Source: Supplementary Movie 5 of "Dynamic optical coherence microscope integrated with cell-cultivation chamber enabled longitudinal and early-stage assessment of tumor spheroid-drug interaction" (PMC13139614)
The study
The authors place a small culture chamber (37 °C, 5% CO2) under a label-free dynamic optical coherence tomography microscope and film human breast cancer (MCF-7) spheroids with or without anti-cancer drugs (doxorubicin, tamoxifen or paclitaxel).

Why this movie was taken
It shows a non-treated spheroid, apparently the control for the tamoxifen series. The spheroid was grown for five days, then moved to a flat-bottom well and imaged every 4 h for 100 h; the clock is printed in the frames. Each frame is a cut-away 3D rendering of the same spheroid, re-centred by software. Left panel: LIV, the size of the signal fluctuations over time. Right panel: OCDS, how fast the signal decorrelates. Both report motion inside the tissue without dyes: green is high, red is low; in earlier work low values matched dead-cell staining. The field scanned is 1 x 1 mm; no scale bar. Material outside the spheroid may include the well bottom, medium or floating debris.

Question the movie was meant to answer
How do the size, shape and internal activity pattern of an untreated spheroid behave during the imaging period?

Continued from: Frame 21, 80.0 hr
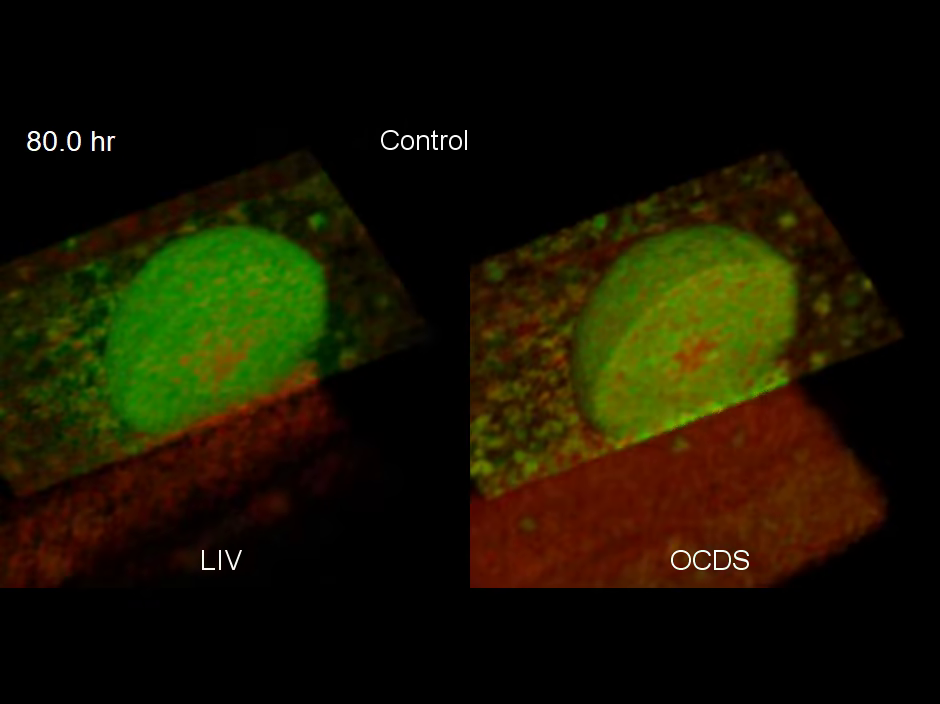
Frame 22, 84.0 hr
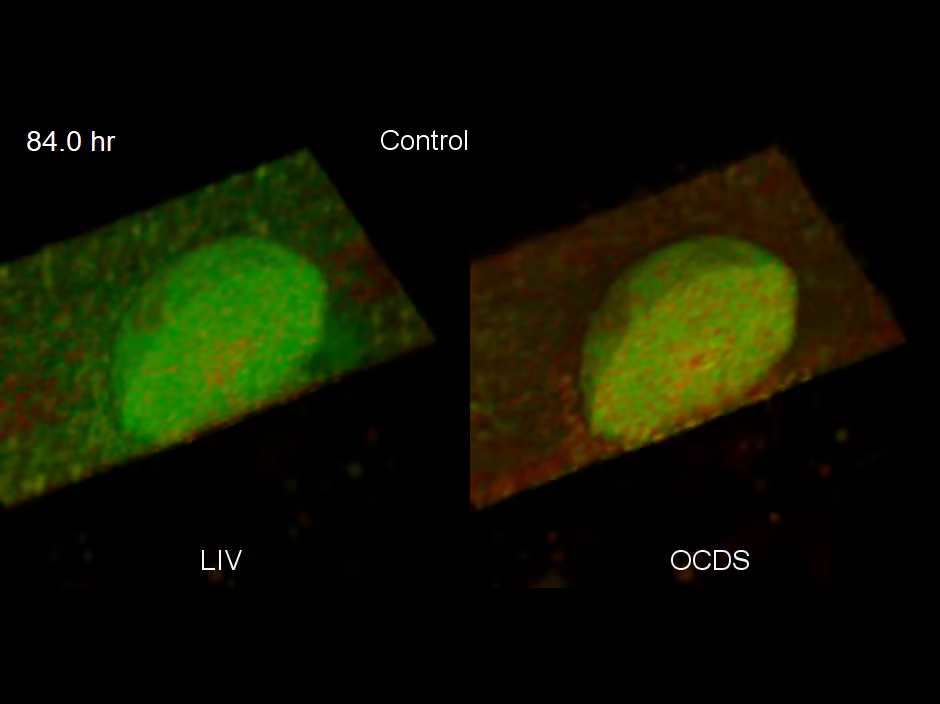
Cells at the centre of the spheroid are still less active than their neighbours, but the visible slow patch has shrunk rather than spread. Low-LIV specks remain in the same central place, while OCDS keeps only a small slow spot there, with fast and slow patches scattered around it. Dead tissue should not recover its motion in 4 h, so either many of these cells are alive and only slowed, or the cut passes through less of the patch. The movie cannot separate these. In another untreated spheroid filmed for this study, a central patch also vanishes from OCDS within 4 h, so such fading is not peculiar to this one. The patch's position over four time points still fits limited oxygen and nutrient supply.

The spheroid itself has not shrunk measurably. It is about 3-4% narrower, but its cut face keeps the length reached at 80 h, 5-6% beyond that at 72 h, so a turned or shifted cut is likelier than cell loss. The outline remains unbroken, with no sign of cells separating.

The basal edge has turned from fast to mixed or slow in OCDS as the layer below vanished, so it remains unreliable evidence of cell state.

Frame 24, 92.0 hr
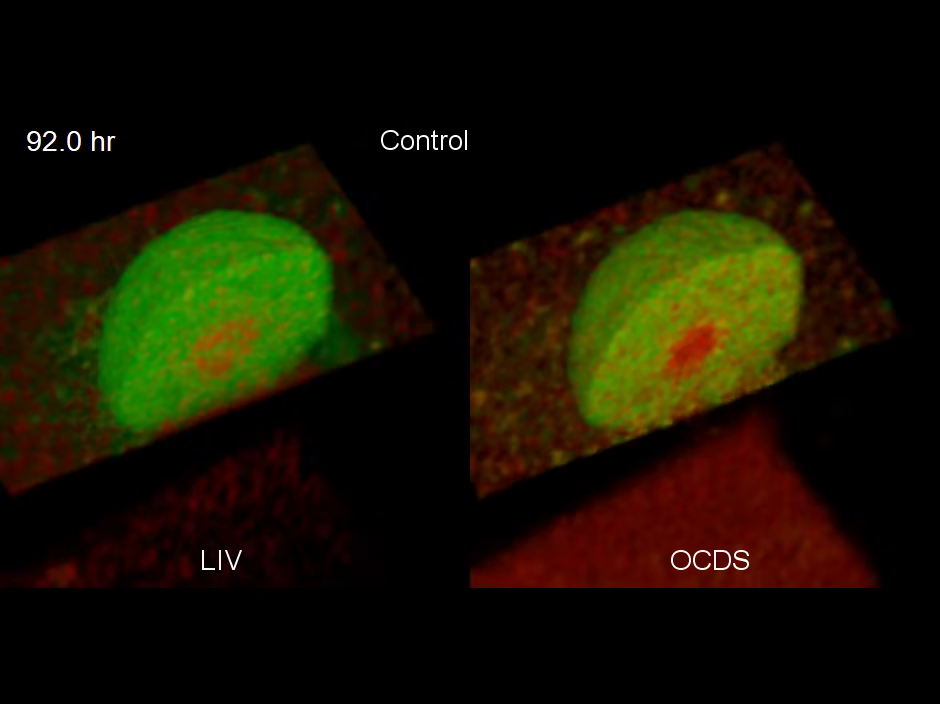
Cells at the centre of the spheroid have now formed a distinct low-motion core, surrounded by a thick active shell. OCDS shows a compact slow patch at 88 h that becomes nearly solid by 92 h and spans about a quarter of the spheroid's width. LIV falls over a similar or slightly wider area but stays speckled, so some sizeable fluctuations persist there. Limited diffusion of oxygen and nutrients probably drives this by cutting the ATP available for intracellular movement. In other untreated MCF-7 spheroids, low-LIV, low-OCDS centres matched dead-cell staining [PMC10858208], but neither signal proves death here, and the core may mix quiescent, dying and dead cells. Its return in the same place suggests that the retreat at 84 h was at least partly a shifted cut.

The spheroid is also larger: the cut face is about 7% longer than at 84 h and about 13% longer than at 72 h. Eight hours of two-day doubling would add only about 4%, so part of the latest step is scatter, but the 20 h trend is close to what division could supply. The smooth dome suggests that the outer cells remain well joined as the centre slows.

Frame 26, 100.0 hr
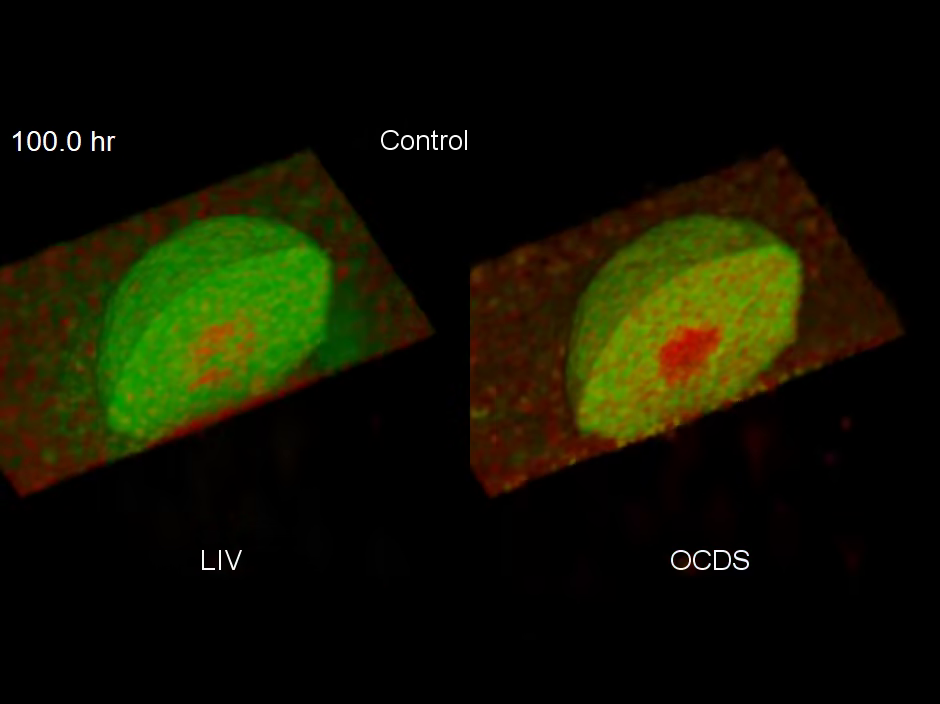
The slow central core persists and enlarges again while the shell around it stays active. In OCDS its area is nearly unchanged at 96 h, then grows by about a sixth at 100 h, when it spans slightly more than a quarter of the spheroid's width and is more solid. The cut face has shifted somewhat, which could exaggerate the gain, but the core has now persisted in the same place for four time points. More inner cells are probably passing the limit of oxygen and nutrient supply. The low-LIV area widens only slightly and remains speckled, so part of the core still fluctuates strongly but slowly, as a mix of quiescent, dying and dead cells might.

The spheroid is about 3% larger at 96 h; at 100 h its width returns to the 92 h value but its cut face stays about 3% longer. This is close to what two-day doubling would add, though within the scatter, so growth over this interval is uncertain. The smooth outline suggests the outer cells remain joined. Over 100 h, this untreated spheroid grew fairly steadily and developed a low-motion centre without drug.

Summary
This MCF-7 spheroid lives by diffusion: oxygen and nutrients enter from the medium, while junctions, probably E-cadherin-based, hold its cells together. ATP-driven motion inside living cells probably supplies most of the LIV and OCDS signal. At 0 h the spheroid is compact and active throughout. It widens by about a quarter by 36 h, gains only about 2% from 36 to 52 h, then adds about 8% by 68 h and a further 20% or so by 100 h. It ends about 1.6 times its starting size, or roughly four times the volume if growth is equal in all directions. That averages one volume doubling per 50 h or so, a pace division could explain.

Low-LIV specks cluster loosely below the middle at 68 h. A central patch low in both signals appears at 72 h, is clear at 80 h, shrinks at 84 h, and becomes a nearly solid OCDS core by 92-100 h. Limited diffusion is the likely cause. The surrounding shell stays active and the outline smooth, so the outer cells probably remain viable and joined.

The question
The movie answers this clearly for this one spheroid's overall behaviour, but only partly for the cause. Without drug, the spheroid enlarges (compare 0, 36, 68 and 100 h), keeps a smooth, rounded dome, and changes from activity throughout (0-64 h) to an active shell around a low-motion core (72-100 h). Low activity in a treated spheroid therefore need not come from the drug; its timing and location matter. Two other untreated spheroids filmed for the study also enlarge and end with a slow OCDS centre, so the pattern is not unique, but one already shows a central patch at 0 h, so the timing varies. Changes of a few percent between time points are within scatter, because the cut plane shifts and the base is poorly shown. The movie cannot show whether the core's cells are dead.

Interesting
First, the core's two signals differ at 100 h: OCDS is almost uniformly slow, while LIV stays speckled. In another control, OCDS shows a slow centre at 100 h but LIV hardly falls there. OCDS is selective for slow motion whereas LIV reports only its magnitude, and earlier work also saw the core more clearly in OCDS [PMC8606131]. Inner cells may pass through a slow but still fluctuating state. MCF-7 spheroids can also form a lumen bordered by apoptotic cells [PMC4896021]. I am confident of the difference and unsure of its meaning. Live/dead and cleaved-PARP staining of sections matched to the scans would test it.

Second, size may set the onset better than elapsed time. If all movies share one scale, the lasting OCDS core emerges at broadly similar lengths, within about 10%, in this spheroid and two other controls, although one reaches that stage at 44 h and the others at 72-76 h. That fits a diffusion limit, but the transient patch at 0 h in the smaller early-core spheroid argues that supply or handling matters too. Confidence is low to moderate. Oxygen probes, pimonidazole staining, and spheroids of chosen size or altered oxygen would test it, with core volume measured in full 3D.

Third, the apparent growth pause at 36-52 h rests mainly on a 3-4% drop between 44 and 48 h, when the surroundings also change abruptly. It may be an imaging offset rather than slower division. Full 3D volumes, EdU labelling and cell counts across that interval would decide.

